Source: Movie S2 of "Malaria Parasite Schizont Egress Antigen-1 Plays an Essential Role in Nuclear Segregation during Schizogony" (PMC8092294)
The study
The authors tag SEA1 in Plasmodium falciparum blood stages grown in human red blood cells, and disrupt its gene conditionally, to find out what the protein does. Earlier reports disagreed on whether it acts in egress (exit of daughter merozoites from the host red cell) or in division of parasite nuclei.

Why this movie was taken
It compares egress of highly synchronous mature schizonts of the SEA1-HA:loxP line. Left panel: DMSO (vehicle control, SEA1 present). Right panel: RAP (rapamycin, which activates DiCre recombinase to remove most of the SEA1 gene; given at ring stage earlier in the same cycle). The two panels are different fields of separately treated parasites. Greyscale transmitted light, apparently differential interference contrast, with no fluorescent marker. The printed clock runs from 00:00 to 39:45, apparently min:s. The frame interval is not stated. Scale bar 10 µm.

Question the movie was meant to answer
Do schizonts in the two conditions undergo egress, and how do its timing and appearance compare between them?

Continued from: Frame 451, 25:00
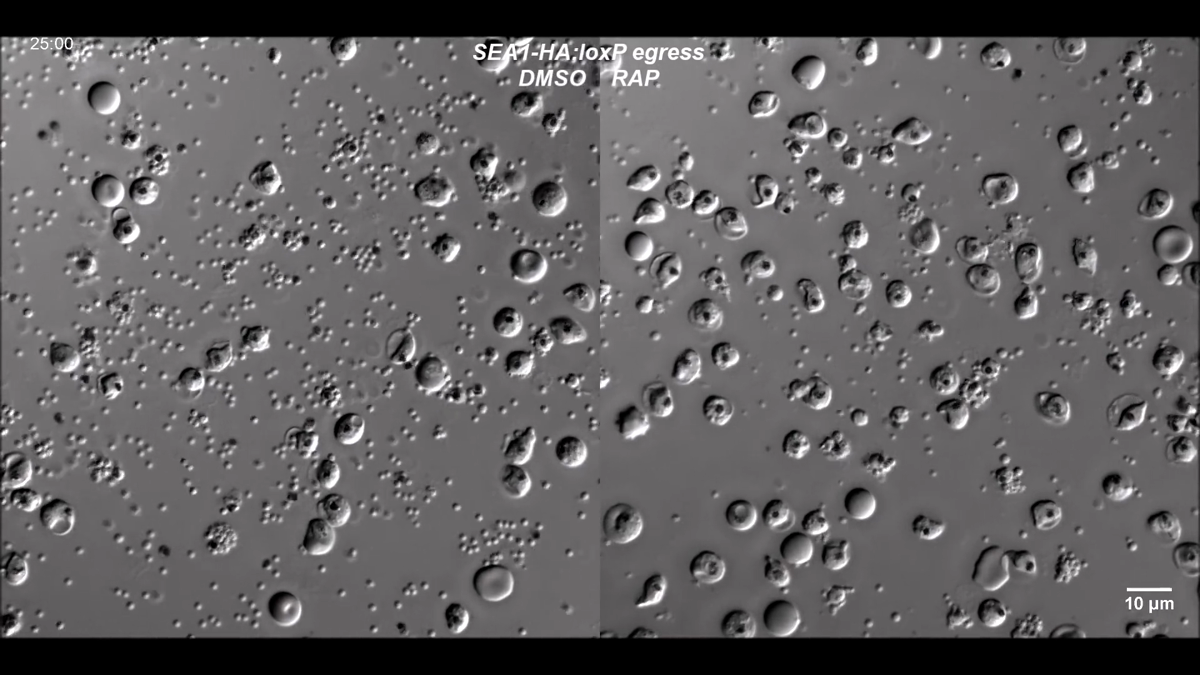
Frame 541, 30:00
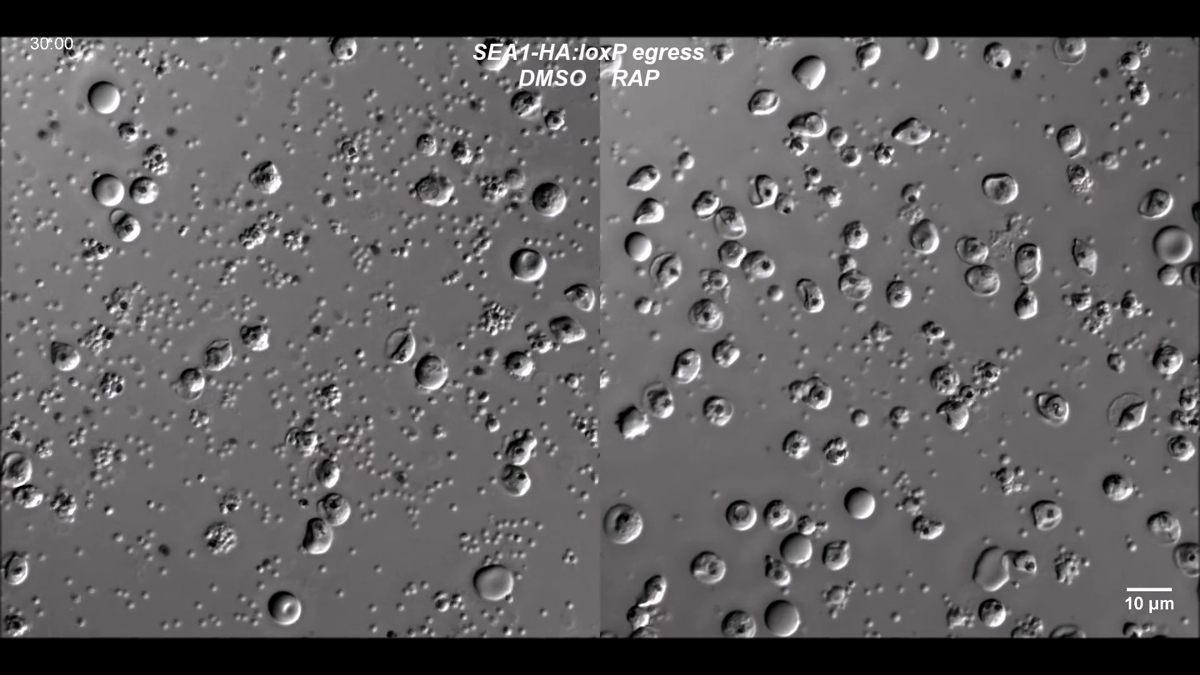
SEA1-expressing schizonts continue completing egress, with about seven rupturing, while I can confirm only one convincing new rupture after SEA1 depletion. The DMSO lead now spans three successive intervals, but each field holds different cells, so uneven maturity could still explain it.

Two rounded, lobed DMSO schizonts show that rupture and dispersal are separable. One is intact at 26:10, and by 26:40 its brood is spraying out, largely out of the focal plane. The other waits until about 27:30 and opens by 28:20 as a rosette around haemozoin, still clustered at 30:00. Attachment to the residual body or surrounding membrane probably holds this brood, so clumping alone is not specific to SEA1 loss.

The more telling difference is what the clump contains. The RAP schizont that opens by 29:40 becomes a dense rounded core with small granules to one side, not a rosette of even merozoites, and the large rounded bodies from earlier bursts persist unchanged. Another rounded, lobed parasite stays enclosed throughout. The RAP field gains few free merozoites, as expected with one new opening. Incomplete partition of the schizont is likely; defective nuclear division could cause it, though nuclei are not visible.

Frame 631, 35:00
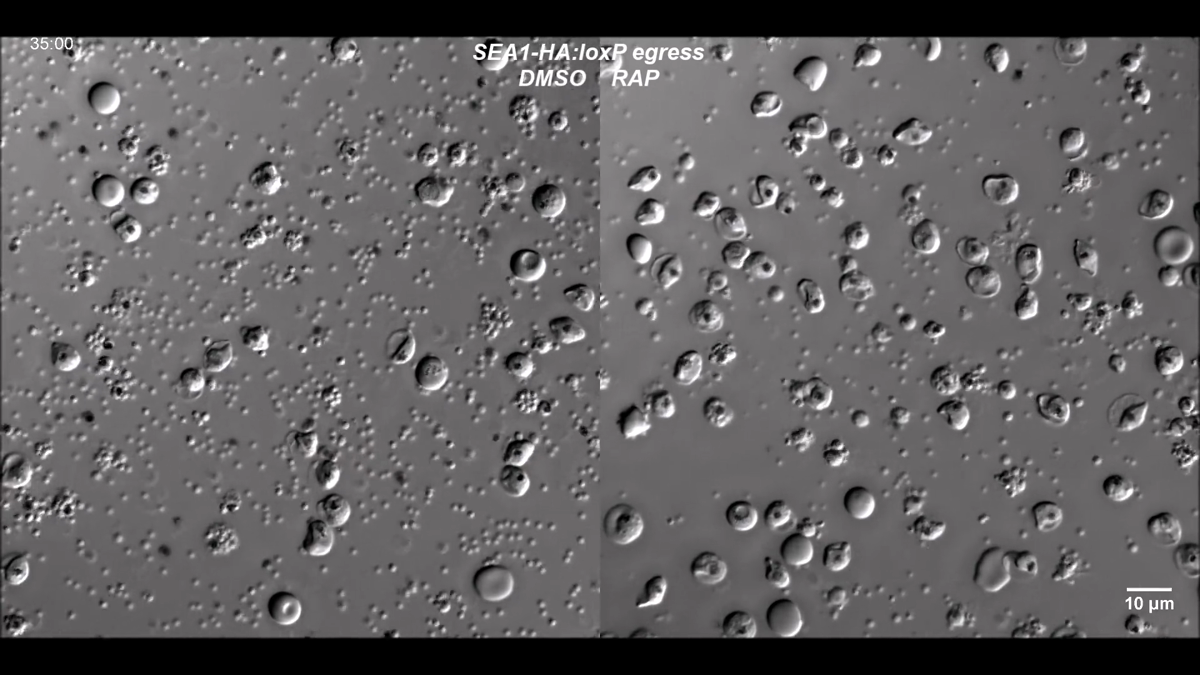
SEA1-depleted schizonts are rupturing again, about five in this interval against two clear new ruptures with SEA1 present. This weakens the DMSO lead I noted earlier; uneven maturity within each field would explain such swings at least as well as slower egress without SEA1.

The RAP products again are mixed. A rounded schizont opens by about 30:30, and by 31:30 only a smooth rounded body much larger than a merozoite and a few ordinary merozoites lie where it burst. Another scatters particles by 30:45. A third has become a bumpy clump by about 32:05 that first spreads and then draws together; a fourth stays closed until after 34:30 and is a knot of particles by 35:00, too young to judge. Their hosts give way, but much of the schizont often leaves as a lump, fitting incomplete partition into merozoites.

In DMSO, a lobed schizont waits until about 34:15, then loosens into separate merozoites by 35:00; another becomes an evenly lobed cluster by about 34:00 and stays together. Several older broods barely spread further, and dark pigment bodies, probably residual bodies, shift among them. The remaining DMSO cells are mostly crescent-bearing or crumpled and hardly change, which need not mean they cannot still release.

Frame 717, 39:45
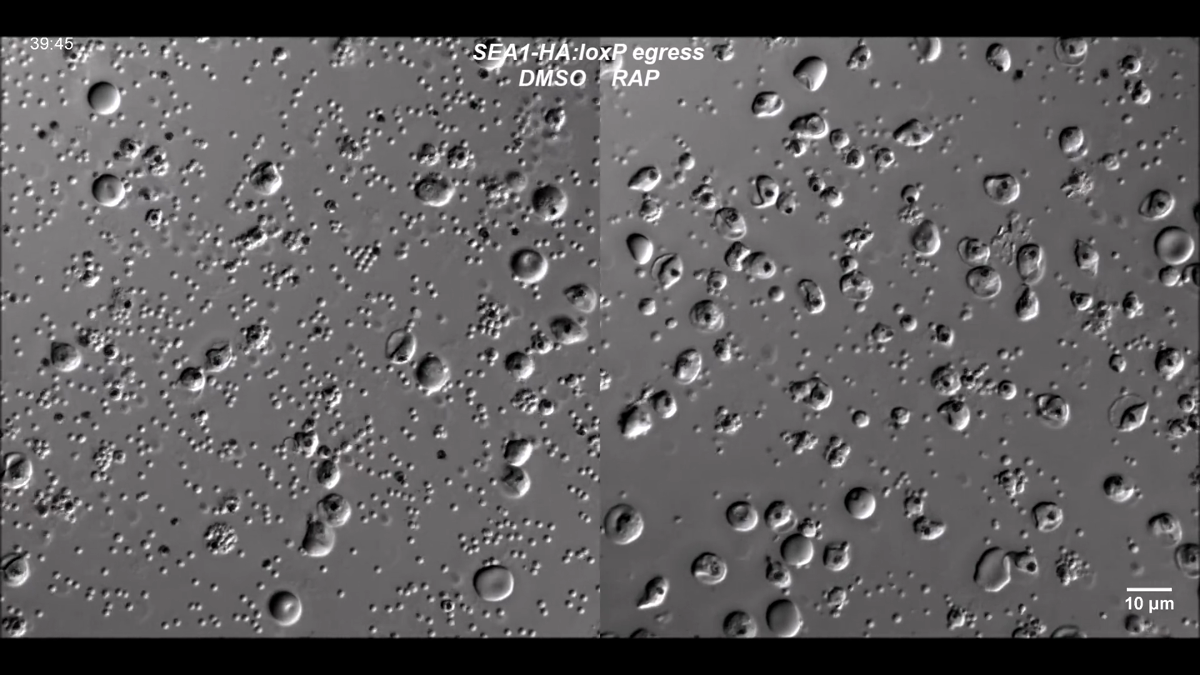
Both populations are still completing egress, about four schizonts in each. Beside an uninfected cell, a rounded DMSO schizont opens by 35:25 and its crescent-bearing neighbour by 36:30, leaving pigment, probably in residual bodies, among single merozoites. A crumpled DMSO cell stays closed until about 37:40, opens as a cluster by 38:10 and remains clustered, so crumpling does not rule out later release. Another long-enclosed cell is just breaking up at the end.

SEA1-depleted schizonts open by about 37:00, 38:00, 38:45 and 39:20. Two of these show a rounded core with merozoites around it, and the others barely disperse.

By the end, roughly three quarters of the DMSO schizonts I can follow have ruptured, against about half after SEA1 depletion, and free single merozoites are about twice as many in DMSO. The late crispness of free merozoites in both fields is partly refocusing. The RAP field is instead dotted with rounded bodies of roughly 3 to 4.5 µm, many pigmented, against dark DMSO remnants of about 2 µm. Across the movie, most of SEA1 is dispensable for host rupture, while merozoite output is poor without it because much of the schizont leaves unpartitioned. Defective nuclear division is a likely cause, but this movie cannot show nuclei or exclude slower egress in some cells.

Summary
Mature *P. falciparum* schizonts hold merozoites around haemozoin inside a vacuole and the host red cell. In other work, PKG and SUB1 trigger vacuole breakdown, then host membrane rupture (PMC3649973, PMC10325081). At 00:00 nearly all schizonts are enclosed. Some round up and become lobed by 03:40, and the first ruptures come by about 05:05 with SEA1 present and 05:35 after its depletion. Both populations rupture in a wave from about 10:25, lasting to about 17:20 in RAP and 20:00 in DMSO, and continue at fluctuating rates to 39:45. Rounding often precedes opening, but the wait varies from under a minute to many minutes.

SEA1-expressing schizonts commonly release even, single merozoites, sometimes within 30 s, and leave small dark residual bodies; some broods stay as rosettes. SEA1-depleted schizonts typically release fewer merozoites and leave lumps, many ending as rounded, often pigmented bodies of roughly 3 to 4.5 µm, against about 1.5 to 2 µm for a merozoite. By 39:45 about three quarters of DMSO schizonts and about half of RAP schizonts that could be followed have ruptured, and free single merozoites are about twice as many in DMSO. Without SEA1, much of the schizont probably fails to be partitioned into merozoites, perhaps because nuclear division is defective.

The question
The movie answers it partly. Schizonts rupture in both conditions, starting within about half a minute of each other (by 05:05 in DMSO, 05:35 in RAP), so most of SEA1 is dispensable for host rupture. Appearance differs: compare 12:30, 25:00 and 39:45, where DMSO broods give many separate merozoites and RAP bursts give fewer, with large rounded bodies or lumps. Timing is less settled. More RAP parasites remain enclosed at 39:45, but interval rates swing and each treatment has one field, so slower or incomplete egress in some cells remains possible. Nuclei are invisible, so the movie is compatible with a division role but does not show it.

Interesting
1. The large rounded bodies after RAP egress, clear at 12:30, 25:00 and 39:45, are probably enlarged residual bodies. The study's Hoechst-stained Movie S4 shows one RAP schizont leaving a similar body that contains DNA, whereas the DMSO schizont of Movie S3 leaves a small dark remnant. Loss of the segmentation protein PfMOP also leaves agglomerates attached to the residual body while rupture timing stays normal (PMC4853479), so a budding defect could look alike. Confidence is high that the bodies are present and moderate on identity. DNA, plasma membrane and inner membrane complex markers would separate failed nuclear division from failed budding.

2. Some DMSO merozoites look separate for minutes before release, and some broods stay as rosettes afterwards. Segmentation, host rupture and dispersal may be separately controlled. Clumped release also follows loss of the egress phospholipase LCAT (PMC10325081), so clumping alone does not prove a division defect. Confidence is moderate. Vacuole and host membrane markers, calcium imaging and timed PKG or protease inhibition could locate the rate-limiting step.

3. A few host membranes bead or crumple before opening, including a DMSO cell that tears by about 12:45. This could reflect cytoskeletal weakening or ion imbalance rather than death. Confidence is low, with few cases. Labelled spectrin, a permeability dye and altered osmolarity would test it.

